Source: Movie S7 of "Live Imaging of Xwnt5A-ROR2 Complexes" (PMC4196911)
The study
The authors made an EGFP-tagged version of the Xenopus Wnt protein Xwnt5A and use reporter assays, live imaging and fluorescence correlation spectroscopy to study how it signals and how it relates to its co-receptor ROR2.

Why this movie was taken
It is a control for overexpression, repeating the imaging of the tagged protein in embryos depleted of their own Xwnt5A. Dorsal blastomeres of eight-cell embryos received Xwnt5A antisense morpholino (1.6 pmol), Xwnt5A-EGFP mRNA (150 pg) and Gap43-mCherry (125 pg). Dorsal marginal zone explants were filmed at stage 10.5 by spinning disc microscopy at room temperature. Green: Xwnt5A-EGFP. Red: Gap43-mCherry, a membrane-anchored marker (named in the matching figure legend, not in the movie caption). Single merged panel. Optical sections 0.5 µm apart, taken every 20 s for about 10 min; the printed clock runs from 0 to 9 min 53 s. Whether frames are projections is not stated; the scale bar length is not given.

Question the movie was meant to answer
Where is Xwnt5A-EGFP in these cells, how is it distributed, and does this change over time when endogenous Xwnt5A is depleted?

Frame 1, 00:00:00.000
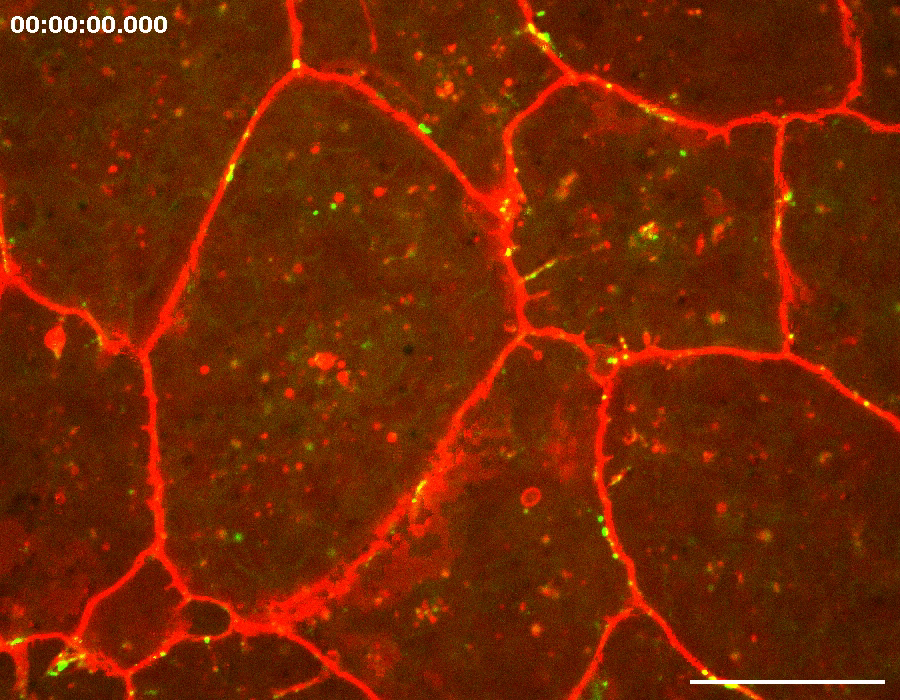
These are dorsal marginal zone cells of an early Xenopus gastrula, tissue that will later narrow and lengthen by convergent extension. Xwnt5A helps control such movements, largely through β-catenin-independent signalling with Frizzled receptors and ROR2. Wnts are generally lipid-modified in the ER, carried through the Golgi by Wntless and released at the surface, where they tend to stay close to membranes; receiving cells can then endocytose them with their receptors. Here the morpholino lowers endogenous Xwnt5A, so the tagged protein should act more as a replacement than an excess. The movie asks whether its distribution still holds.

At the start, Gap43-mCherry outlines large cells in close contact, with short protrusions along their borders and internal membrane compartments. Xwnt5A-EGFP does not coat these borders evenly: it sits in discrete puncta and short patches along some contacts and near cell corners, leaving long stretches nearly bare. One thin process reaching from a contact over the neighbouring cell also carries it. Inside cells, small spots and clusters of Xwnt5A-EGFP, some overlapping Gap43-mCherry, are probably secretory or endocytic compartments. A single frame cannot separate outgoing from internalised Wnt, nor show which cell owns a punctum at a shared border.

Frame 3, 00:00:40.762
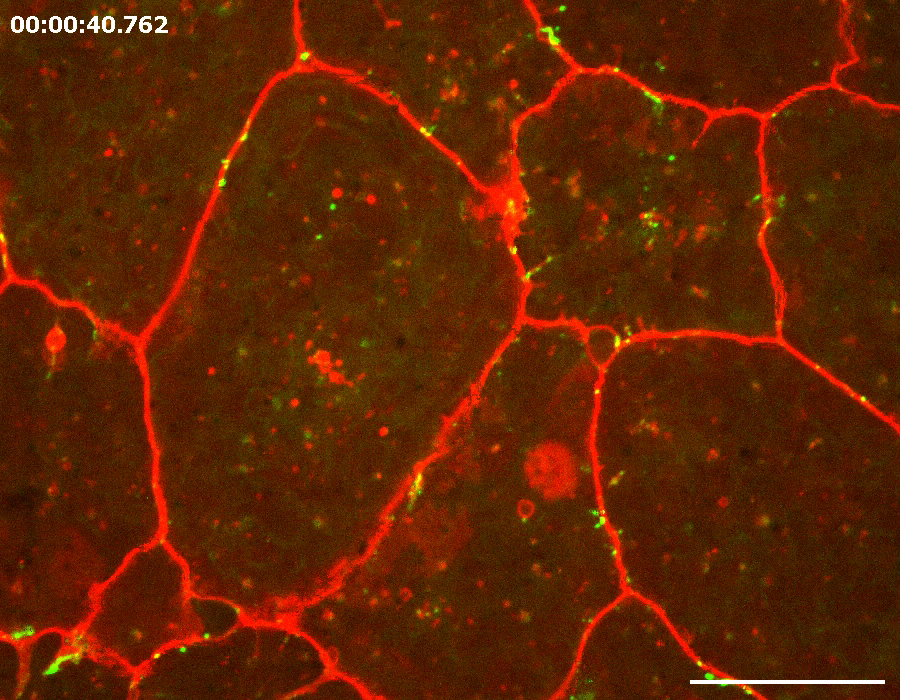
The cells remodel their membranes within seconds, while Xwnt5A-EGFP largely keeps its places on them. Over 40 s, Gap43-mCherry shows the broad membrane sheet along the large cell's lower contact thinning to a narrower border, a short spur off a neighbouring contact lengthening, and a rounded membrane patch appearing inside an adjacent outline. This patch is probably a protrusion or bleb from a cell above or below entering the optical section, and a focus shift could contribute to the thinning sheet.

Meanwhile, most Xwnt5A-EGFP patches persist at the same contacts and corners, changing shape and moving with the borders rather than spreading along them. This suggests local retention, perhaps by receptors or heparan sulphate proteoglycans, though molecules could still exchange within a patch. The Wnt-carrying process loses its visible outer part but keeps signal near its base, consistent with retraction or tilting out of focus. The internal cluster in that neighbouring cell rearranges into smaller spots, without a traceable delivery or uptake event.

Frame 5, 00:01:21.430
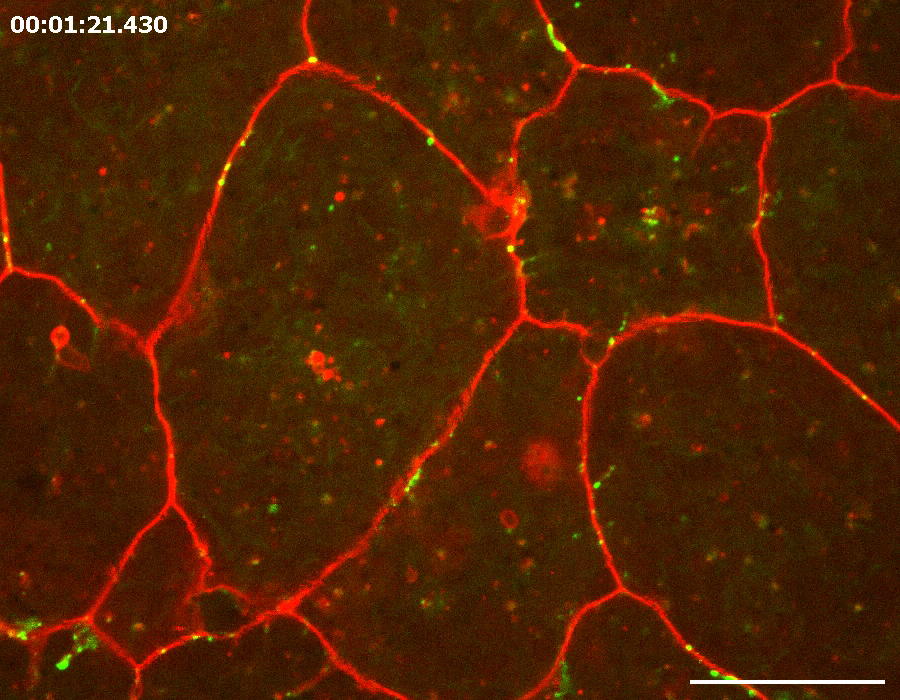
The cells keep reshaping their contacts, and Xwnt5A-EGFP still holds in local patches. The large cell's left contact shortens by about a fifth as its lower junction shifts upward. This could be active junction shortening, but a tilted contact crossing a changing focal plane would look similar. At the cell's membrane-rich upper corner, Gap43-mCherry opens from a dense mass into a loop, probably a fold or bleb, while Wnt puncta remain beside it. The rounded membrane patch in the lower cell shrinks and dims, perhaps because its surface is moving through the section.

The Wnt-carrying process draws in further and splits into two short prongs at its base. On the right-hand contact, a small Wnt punctum that had sat on the border steps just off it into the lower cell's outline, on a thin process or in a vesicle. Near the lower-left junction, the elongated Wnt patch breaks into a clumpy cluster as bright Gap43-mCherry withdraws from it, so not all Wnt follows the visible border; this cluster may sit on thin membrane or in the extracellular gap.

Inside the large cell, a bright Wnt punctum appears, then shifts a little and dims without vanishing, probably a vesicle moving partly out of focus. Its origin and direction of transport remain unknown.

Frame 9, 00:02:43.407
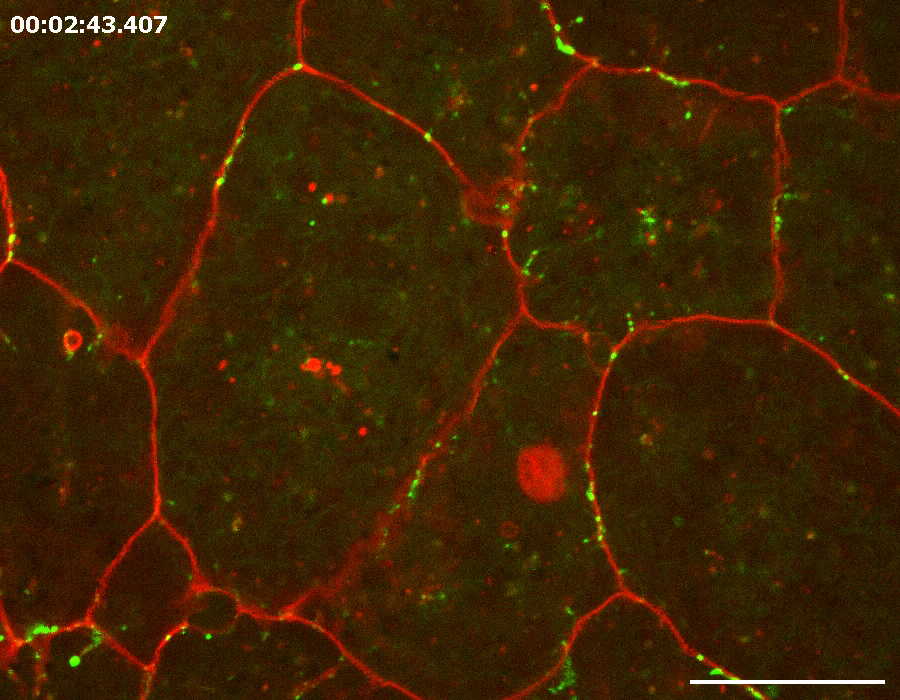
The cells move Xwnt5A-EGFP on thin processes that extend and retract, while the larger contact patches stay put. On the right-hand neighbour of the lower cell, a Wnt-tipped or Wnt-coated process shortens over about a minute until its bright punctum lies on the contact, which fits retraction, perhaps by actin remodelling. Meanwhile, short Wnt-bearing processes at the contact between the large cell and the smaller cell beside it swing and become a longer beaded strand. The small punctum that had stepped off the right-hand contact is back on the border by 2:02. Because it sat on this border before, surface Wnt returning with a thin process is likelier than fresh secretory delivery, although a short excursion in a vesicle is not excluded.

Inside the large cell, the bright Wnt punctum recovers, lingers in the same region until 2:23 and is out of the section by 2:43. It therefore behaves as a lasting, mobile compartment rather than a flicker.

The rounded Gap43-mCherry patch in the lower cell enlarges and sharpens. It is probably membrane from a protrusion or an overlying cell meeting the focal plane. It carries no obvious Wnt, showing that exposed membrane alone does not guarantee Wnt accumulation.

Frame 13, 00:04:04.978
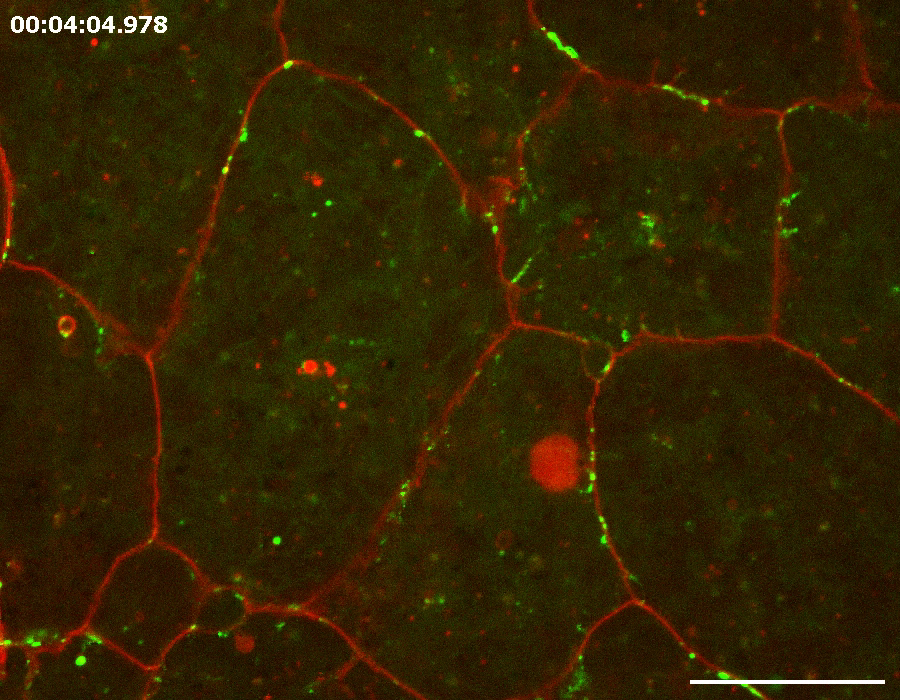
The cells keep Xwnt5A-EGFP on processes that stay rooted at their contacts. Between the large cell and its smaller right-hand neighbour, the curved, beaded Wnt strand swings and straightens within about a minute into a nearly continuous line, its base still on the border. Such stiffening fits an actin-supported filopodium, although the strand may simply have rotated into the section. Gap43-mCherry broadens beside its base and then narrows to a side spur, so this stretch of membrane is actively protruding. On the smaller cell's far border, Wnt patches resolve into two short side processes.

The large cell's left contact, which had shortened by 1:21, lengthens again as its lower junction moves back. This is a reversible fluctuation, not lasting junction shortening. Near the junction at the base of the smaller cell, a column of Wnt puncta condenses into one clump, and the patch on the upper contact becomes longer and more continuous; local clustering or folding of Wnt-bearing membrane could explain both.

Inside the large cell, a bright Wnt punctum is in the section again by 3:04, near where one was last seen at 2:23, and then hardly moves for a minute. It is probably the same vesicle, paused. The rounded Gap43-mCherry patch grows rounder, still without obvious Wnt.

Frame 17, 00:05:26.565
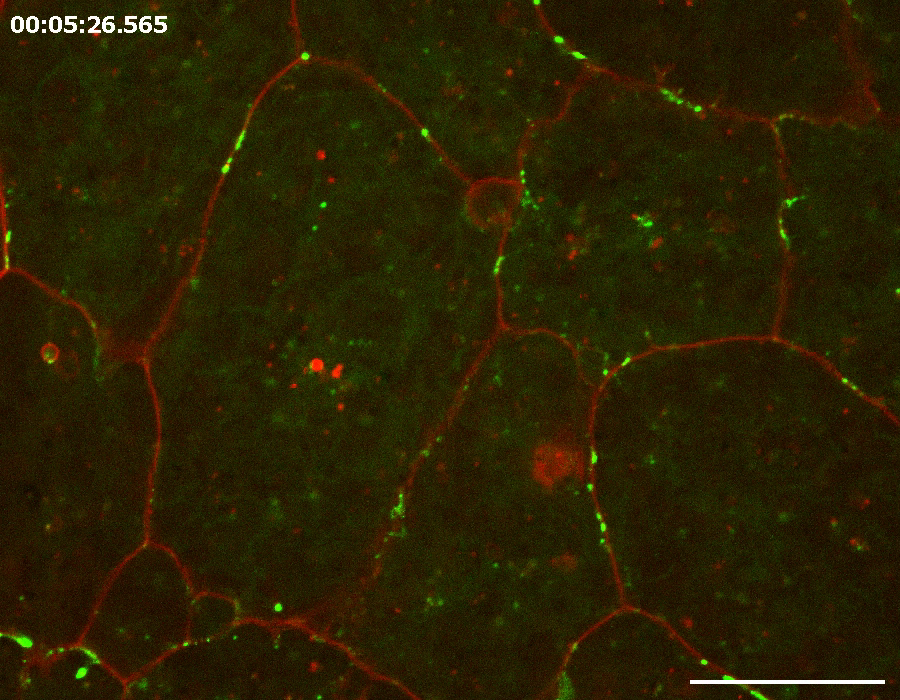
The smaller cell beside the large cell draws in its Wnt-bearing process. Over about 80 s the strand shortens steadily, its base fixed, until Xwnt5A-EGFP remains as an elongated patch along the contact, and the neighbouring Gap43-mCherry spur also disappears. Shortening in place favours retraction, perhaps by actin disassembly and rearward flow, though tilting could contribute. Wnt thus returns to the contact with its carrier, with no sign of hand-off to the other cell.

At the large cell's upper corner, the folded membrane opens into a nearly closed ring, probably a bleb or rounded protrusion in cross-section. Wnt does not coat the rim but lies in puncta along its outer side and on the adjoining contact. Near the right-hand neighbour's corner, off-border puncta join the border as it rounds, and the uppermost contact's long patch splits into spots.

Inside the large cell, the bright Wnt punctum ends its pause. A punctum of the same size and brightness lies about a fifth of the cell's width away 20 s later, makes a second such jump along the lower border, and is beside that border at 5:27. Long jumps between pauses fit a vesicle carried along microtubules or actin, although frames 20 s apart cannot prove it is one vesicle, and no delivery to the surface is seen. The Wnt-free membrane disc dims and turns patchy, so its surface is probably moving through the focal plane.

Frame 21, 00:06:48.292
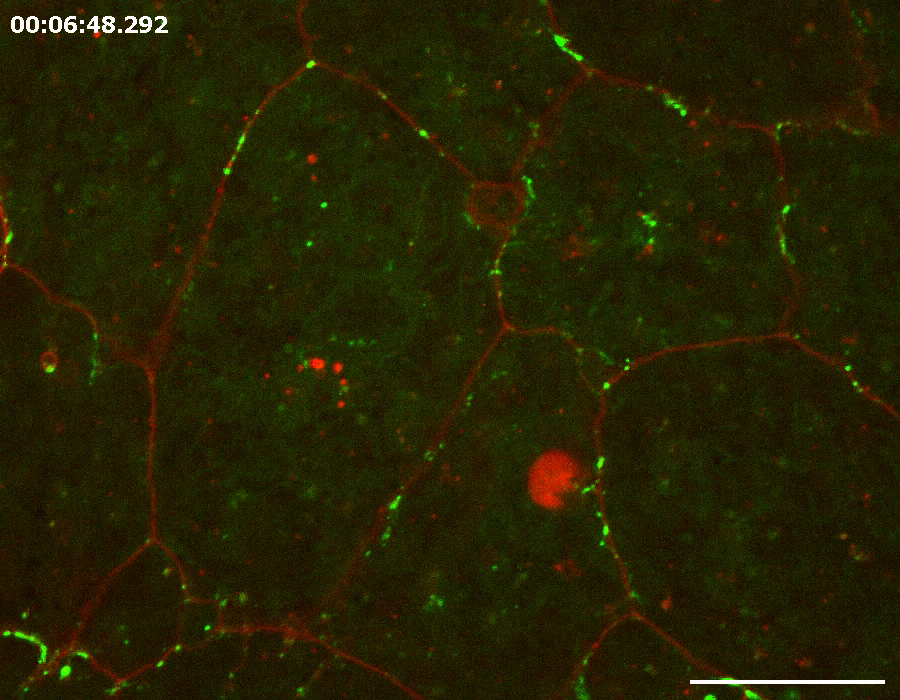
The cells keep drawing in some Wnt-bearing processes and extending others. On the smaller cell's far border, the Xwnt5A-EGFP side branch shortens into contact patches within about 40 s. On the right-hand contact, a Wnt punctum steps off the border toward the lower cell, and in the last 40 s further puncta fill in behind it as a short Wnt-tipped process. Next to it, the Gap43-mCherry disc brightens into a dense, notched body while the cell borders go on bleaching. It is probably a bleb or protrusion cap cut en face, though an internal membrane body is possible; it still lacks obvious Wnt.

The ring at the large cell's upper corner persists, more like a stable protrusion than a brief bleb. Wnt now forms a continuous strand alongside it and puncta at its far rim. The contact patch below stays elongated, then breaks into spots within the last 20 s.

Inside the large cell, the bright vesicle-like punctum stays beside the lower border and fades from the section in the last 40 s. Of the two puncta higher in the cell, one stays fixed and the other moves away from it, widening their gap by about half; they may be a tethered and a loosely held compartment, or process tips.

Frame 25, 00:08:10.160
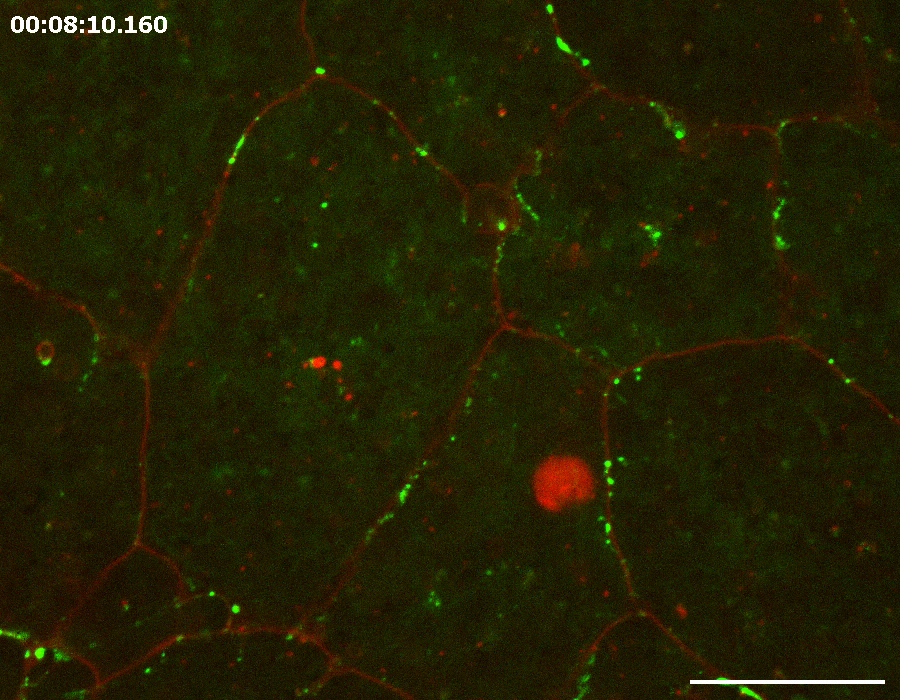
The cells continue to swap which Wnt-bearing processes they hold out, with no net spread of Xwnt5A-EGFP along their borders. Beside the ring at the large cell's upper corner, the Wnt strand swings away from the rim over the last 40 s and becomes a straight, beaded process pointing into the smaller cell's outline, rooted at its upper end. This fits a filopodium-like process lifting off a fold, though rotation into the section could help. The ring's rim fades, while a bright Wnt punctum appears at its base within 20 s and stays, perhaps local clustering or a process seen end-on.

On the right-hand contact, the process reaching toward the Gap43-mCherry body draws back within about a minute; a punctum then lies on the opposite side. Transfer is possible, but a second process would look the same. The body rounds up, still without obvious Wnt.

The membrane loop at the nearby junction collapses into one contact, its puncta staying close by. Inside the large cell, the bright vesicle-like punctum is back in the section by 7:29 and parked beside the lower contact. Of the two puncta higher up, one does not move at all while the other shifts back and forth around one spot, favouring tethered compartments or process tips over vesicles in transit.

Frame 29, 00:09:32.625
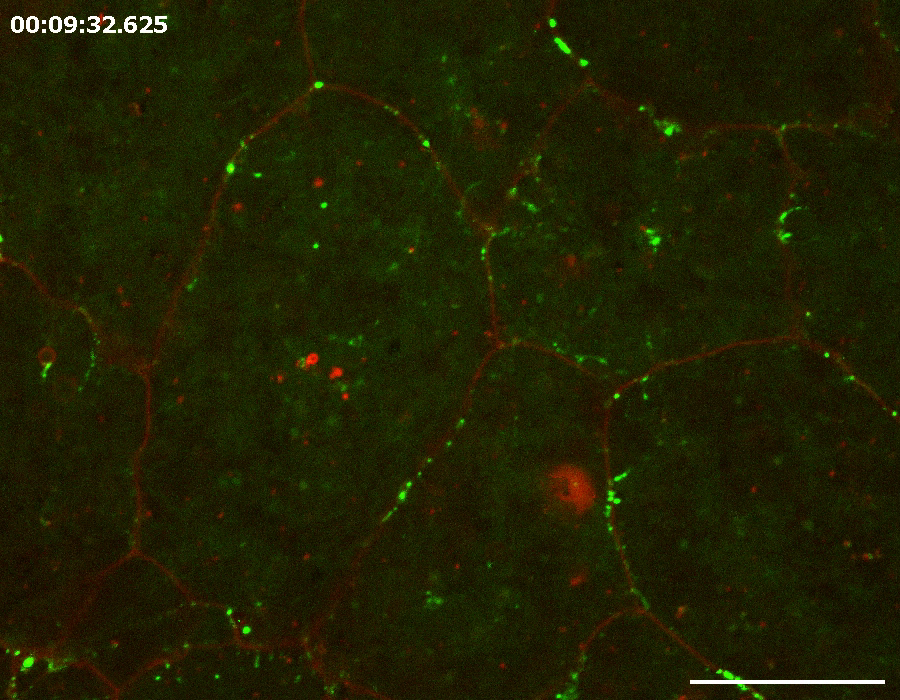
The cells end the film still turning over Wnt-bearing processes, with Xwnt5A-EGFP held in the same kinds of local patches. On the right-hand contact, the puncta facing away from the Gap43-mCherry body grow, over about 80 s, into a cluster of short side processes rooted on the border. This favours a second protruding process over the transfer I raised earlier, and probably reflects actin-driven extension. On the smaller cell's far border, patches likewise rearrange into a curved process. In the left-hand neighbour, a small Gap43-mCherry ring carries a Wnt cap that lengthens into a short tail.

At the large cell's upper corner, the ring collapses into a pointed junction while the straight strand bends and breaks into patches. The bright basal punctum dims and a short strand appears there in the last 20 s, supporting a process previously seen end-on.

The Gap43-mCherry body becomes lobed but stays bright until 9:12, then hollows and loses about 40% of its signal within 20 s, still without obvious Wnt; its surface has probably shifted in the section. The bright vesicle-like punctum stays beside the large cell's lower contact. Of the two puncta above, one stays fixed and the other returns to its place after a short excursion. Across the film so far, patchy Wnt localisation persists in morpholino-injected cells, though knockdown itself is not visible here.

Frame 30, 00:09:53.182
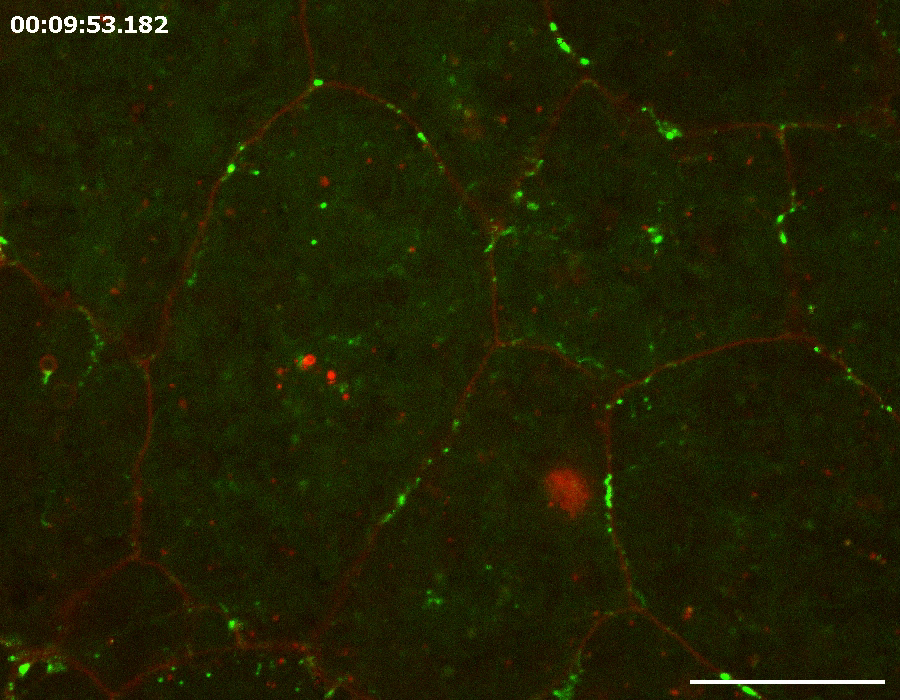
The cells draw Xwnt5A-EGFP back onto their contacts in these last 20 s. On the right-hand contact, the cluster of side processes disappears and a bright, nearly continuous Wnt patch lies along the same stretch of border. On the smaller cell's far border, the curved process likewise resolves into compact patches. Wnt thus seems to stay with the membrane that carries it, with no visible hand-off. Retraction or folding against the border, probably through actin remodelling, would explain this. However, the two sites change together while the hollow in the Gap43-mCherry body closes, so a small focal shift may contribute; the body itself stays as dim as before.

At the large cell's upper corner, a short Wnt patch sharpens below the junction, while the fainter strand above fades. The bright punctum beside the lower contact is no longer separate, and only the Wnt patch on that contact remains. It may have joined the patch or left the section; one frame cannot tell. The two puncta higher in the cell still hold their places. Local, process-borne Wnt therefore persists to the end in morpholino-injected cells, which argues against excess over endogenous Xwnt5A as its cause, provided the knockdown worked.

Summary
Dorsal marginal zone cells hold Xwnt5A-EGFP in local patches on their contacts while remodelling the membranes that carry it. From 0:00 to 9:53, Wnt marks some contact stretches and the large cell's uppermost junction, leaving other membrane nearly bare. Larger patches change shape but stay in place, suggesting retention, perhaps by receptors or proteoglycans; in Xenopus gastrulae, Wnt8 puncta at cell boundaries depend on heparan sulphate (PMC5719454). Molecular exchange is not resolved. The large cell's left contact shortens by about a fifth by 1:21 and has largely lengthened again by 4:05, so there is no lasting junction shortening.

The cells extend and retract Wnt-bearing processes within about 20–80 s. A strand beside the large cell straightens by about 4:05 and shortens into a contact patch by 5:27. Another stands out at 8:10 and is broken up by the end. On the right-hand contact, side processes give way to a continuous patch at 9:53. Actin-driven protrusion probably underlies this, although tilting and focal shifts contribute. Inside the large cell, one bright punctum, probably a vesicle, pauses, jumps and settles beside the lower contact. Gap43-mCherry dims steadily, probably by bleaching, while Wnt signal and the number of bright Wnt spots stay roughly level, so Wnt's growing prominence is not accumulation.

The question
Xwnt5A-EGFP lies in discrete puncta and elongated patches along cell contacts, at some junctions and on thin processes, with a substantial internal population: only about 55% of detected spots lie on or next to a contact. Wnt marks about a third of the border length at 1:21, 4:05 and 8:10 alike. Details change within tens of seconds, but there is no progressive spread into a uniform coat.

The companion ten-minute movie S8, whose caption mentions no morpholino, shows the same patchy contact label over a similar share of border, with about 85–90% of spots at contacts and few Wnt-bearing side processes. Patchiness is thus common to both conditions; the extra internal and process-borne Wnt here could reflect depletion, imaging depth, embryo or display scaling, and one movie each cannot decide. Persistence after morpholino injection argues against surplus over endogenous Xwnt5A as the cause, but knockdown and protein level are not shown, and the injected mRNA could still overproduce Wnt. Secretion, uptake and transfer remain unresolved.

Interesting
1. A Wnt punctum marks the large cell's uppermost junction throughout. Three-cell junctions may retain Wnt through local receptors or trapped extracellular ligand. Persistence is clear, enrichment uncertain: other junctions have little. Quantify many junctions, label tricellular proteins and photobleach the puncta.

2. The large cell holds internal Wnt puncta with contrasting behaviour. One of a pair, both present almost throughout, becomes virtually fixed from about 4:45, while its partner shifts around one spot. The bright vesicle-like punctum instead jumps up to a fifth of the cell's width in 20 s around 4:05–5:06, then stays near the lower contact. Tethered and motor-driven compartments would explain this; the fixed one could be a particle, and identity across the largest jumps is probable, not certain. Use faster 3D tracking, Golgi and endosome markers, and microtubule and endocytosis blocks.

3. The Gap43-mCherry body, visible from 0:20, changes repeatedly and stays bright while borders bleach, yet lacks obvious Wnt. Nearby processes carry Wnt, and so does a small Gap43-mCherry ring in the left-hand neighbour, which bears a lasting Wnt patch. Cells may load Wnt selectively onto certain membranes. Confidence is low, because the body could be internal or belong to an unexpressing cell. In zebrafish, Wnt5b and Ror2 travel together on cytonemes and are handed over within minutes (PMC10764289); no such hand-off is visible here. Mosaic labelling, z-stacks and ROR2 and actin imaging would test both points.

